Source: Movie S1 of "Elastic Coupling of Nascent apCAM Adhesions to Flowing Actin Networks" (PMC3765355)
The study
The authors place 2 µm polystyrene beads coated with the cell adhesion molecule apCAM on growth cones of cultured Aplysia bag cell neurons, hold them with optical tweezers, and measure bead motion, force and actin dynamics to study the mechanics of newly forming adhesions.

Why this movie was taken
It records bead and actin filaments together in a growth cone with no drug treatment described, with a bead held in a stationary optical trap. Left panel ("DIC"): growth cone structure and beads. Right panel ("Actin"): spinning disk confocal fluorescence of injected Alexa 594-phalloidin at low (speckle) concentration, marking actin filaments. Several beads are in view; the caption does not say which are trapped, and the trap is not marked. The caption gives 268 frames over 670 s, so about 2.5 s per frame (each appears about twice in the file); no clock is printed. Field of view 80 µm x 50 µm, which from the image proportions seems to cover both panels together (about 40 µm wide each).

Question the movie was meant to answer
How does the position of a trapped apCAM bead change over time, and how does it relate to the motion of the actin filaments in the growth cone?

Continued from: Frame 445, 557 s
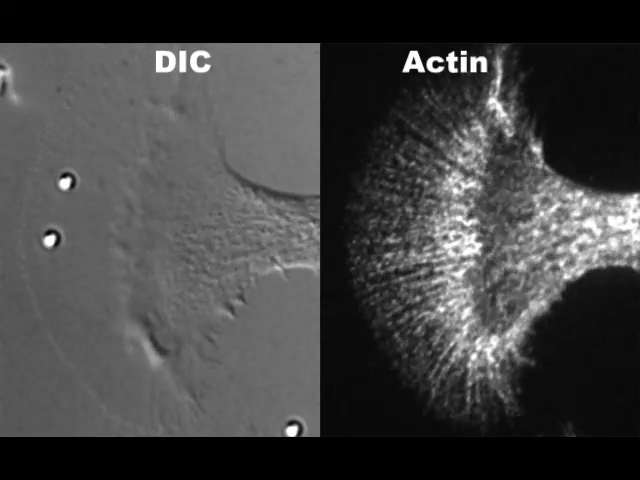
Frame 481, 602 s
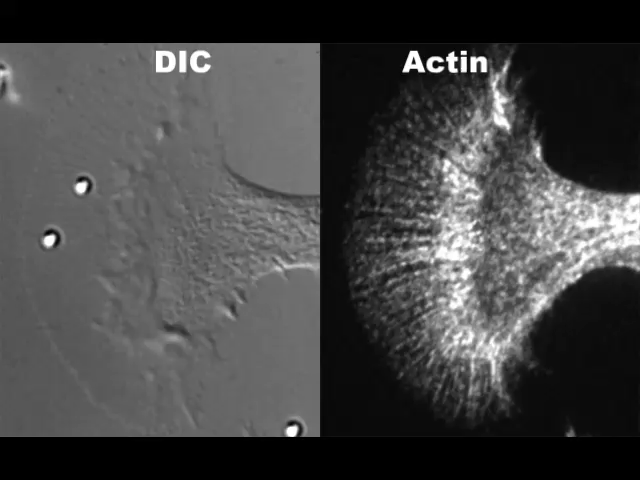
The growth cone finally pulls the upper bead out of its holding position. First it makes its largest failed pull: from about 564 s the bead slides rearward to 0.57 µm at 574 s, then snaps back within one frame by 576 s. A second pull starts near 582 s and does not fail. The bead passes 0.5 µm at 589 s and about 0.95 µm at 594 s, jumps to about 1.5 µm by 596 s, and is 2.1 µm toward the central domain at 602 s. A stationary trap holds a 2 µm bead over only about its radius, so the bead, if trapped, has probably escaped at 594–596 s; a switched-off trap cannot be excluded, but the slow climb beforehand looks like linkages winning. The lower bead has not moved, so the grip is local.

From 592 to 602 s the bead travels at about 9 µm/min while the actin around it flows at 5.5–7 µm/min, so it briefly outruns the network. Stretched linkages, membrane or network probably recoil once the restraint is gone. Phalloidin still shows no distinct accumulation beneath it, so gripping existing actin may suffice. Behind it, transition-zone actin brightens late and scattered mounds rise, but similar changes preceded this pull. On the opposite flank, the deep ridge breaks up, as before.

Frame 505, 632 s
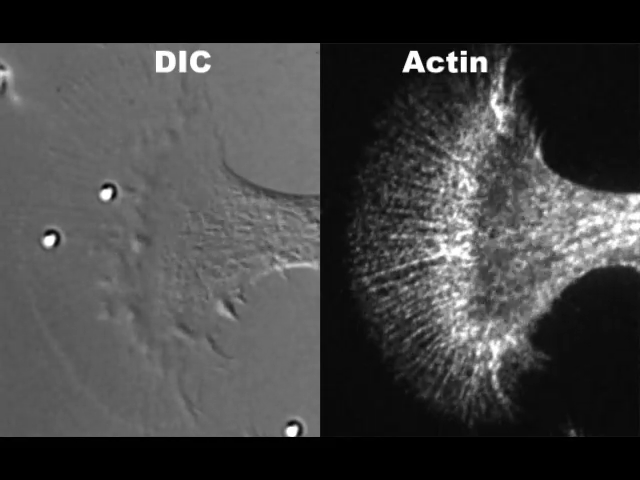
The growth cone now carries the upper bead inward as firmly bound cargo of its actin. From 602 to 632 s it travels a little over 3 µm along a path roughly parallel to the radial bundles and nears the outer margin of the transition zone. It still outruns the actin at about 9 µm/min until about 612 s, then settles to 5.4–5.7 µm/min, the same speed as the actin measured around it (5–6 µm/min). Fast motion that relaxes onto the flow speed supports a recoil after release followed by tight coupling. If this bead was trapped, its total travel of more than 5 µm means it is now free. The lower bead still does not move although actin flows beneath it at a similar speed, so coupling remains local, or a trap still holds that one.

Phalloidin shows no distinct accumulation at the moving bead, so linking to existing filaments still seems sufficient.

From about 617 s, the central transition-zone clump narrows to a node where a long radial bundle meets it, probably through compaction and partial disassembly. Peripheral and neck bundles sharpen broadly too, so a focal shift may contribute. Opposite-flank folds flatten as before.

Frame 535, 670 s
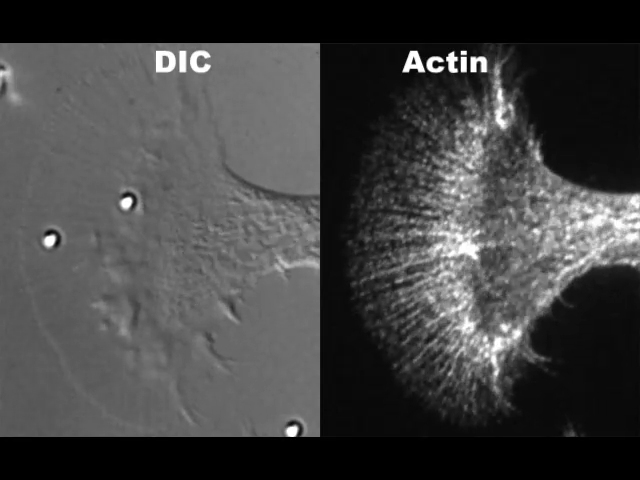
The growth cone keeps hauling the upper bead inward, delivering it from the outer margin of the transition zone into its dense actin. The bead travels about 2.7 µm by 670 s at roughly 4–5 µm/min, slowing slightly toward the end. The actin around it moves at a similar 4.5–5.5 µm/min at first and more slowly at the end, and across this growth cone flow falls from about 6 µm/min near the leading edge to 3–4 µm/min deep in the transition zone. The bead's slowdown is therefore best explained by slower flow under it rather than by a failing clutch. Phalloidin is densest where the flow slows, as expected if incoming filaments pile up there faster than they are disassembled. The lower bead still does not move.

The central actin node tightens and shifts about 1.2 µm toward the central domain, at roughly 2 µm/min. It lies deeper than the bead, where flow is slower, and about 6 µm away. With no distinct phalloidin accumulation beneath the bead, the node is probably unrelated to adhesion.

The concave margin extends thin, curved actin-containing spikes from about 651 s and regains its bundled band by 670 s, perhaps aided by focus. Opposite-flank mounds swell into broader ruffles.

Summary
In this growth cone, actin flows rearward throughout the movie: about 6 µm/min near the leading edge, 3–5 µm/min in the transition zone, and little coherent flow in the central domain. It is densest where it slows, probably through compaction followed by disassembly. Membrane apCAM can act as a clutch, coupling a bead to that flow. Over 670 s the fan of radial bundles and the leading edge persist, while transition-zone actin repeatedly tightens and loosens and short-lived folds rise above it.

The upper peripheral bead passes through three phases. To about 300 s it is not pulled rearward, apart from a brief sideways nudge when a ridge collapses against it at 170–173 s. From about 303 to 576 s it is caught and dropped some fifteen times, sliding 0.15–0.57 µm rearward and then returning, often abruptly, to the same place. From about 582 s one pull does not fail: the bead escapes at 594–596 s and is carried about 8 µm in all, into transition-zone actin. The lower bead never moves although actin flows beneath it. It is probably held in a second trap, as in the study's companion movie of four trapped beads, or stuck.

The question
The trapped bead, probably the upper one, first stays still while actin slides beneath it, then shows load-and-slip motion, then breaks free and follows the actin. The slides are rearward only and mostly run at 2–4 µm/min, slower than the flow, so coupling is partial; the return fits linkages failing and the trap recentring the bead. After escape the bead briefly outruns the actin (about 9 µm/min to 612 s), then matches the flow around it (5.4–5.7, later 4–5 µm/min). The trap is unmarked, so switching it off cannot be excluded, but the preceding climb favours strengthened coupling and escape.

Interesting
The bead's grip fails repeatedly before it holds, sometimes in two steps (478–483 s), and slide length does not grow steadily (0.45 µm at 478 s, 0.16 µm at 554 s, 0.57 µm at 574 s). Several linkages may share the load, with escape when enough bind at once. I am sure of the excursions, less of their cause. Faster bead tracking with a calibrated trap, varying apCAM density on the bead, would test it.

The actin under the bead keeps flowing at about 6 µm/min before, during and after the slips, without distinct phalloidin accumulation. In other work, strong apCAM adhesions go with slowed flow (PMC4493769), so this contact may be too small or too brief to brake the network. Confidence is moderate, since sparse label or bead shadow could hide a local effect. Denser labelling around a bead held longer in a stiffer trap would test it.

Transition-zone actin repeatedly forms compact knots and loosens: the opposite-flank knot tightens at 50–80 s, loosens to about 240 s and partly re-forms by 301 s. Episodic myosin contraction with turnover could explain this. Confidence is moderate, since focus also shifts. Z-stacks with labelled myosin, with and without blebbistatin, would test it.

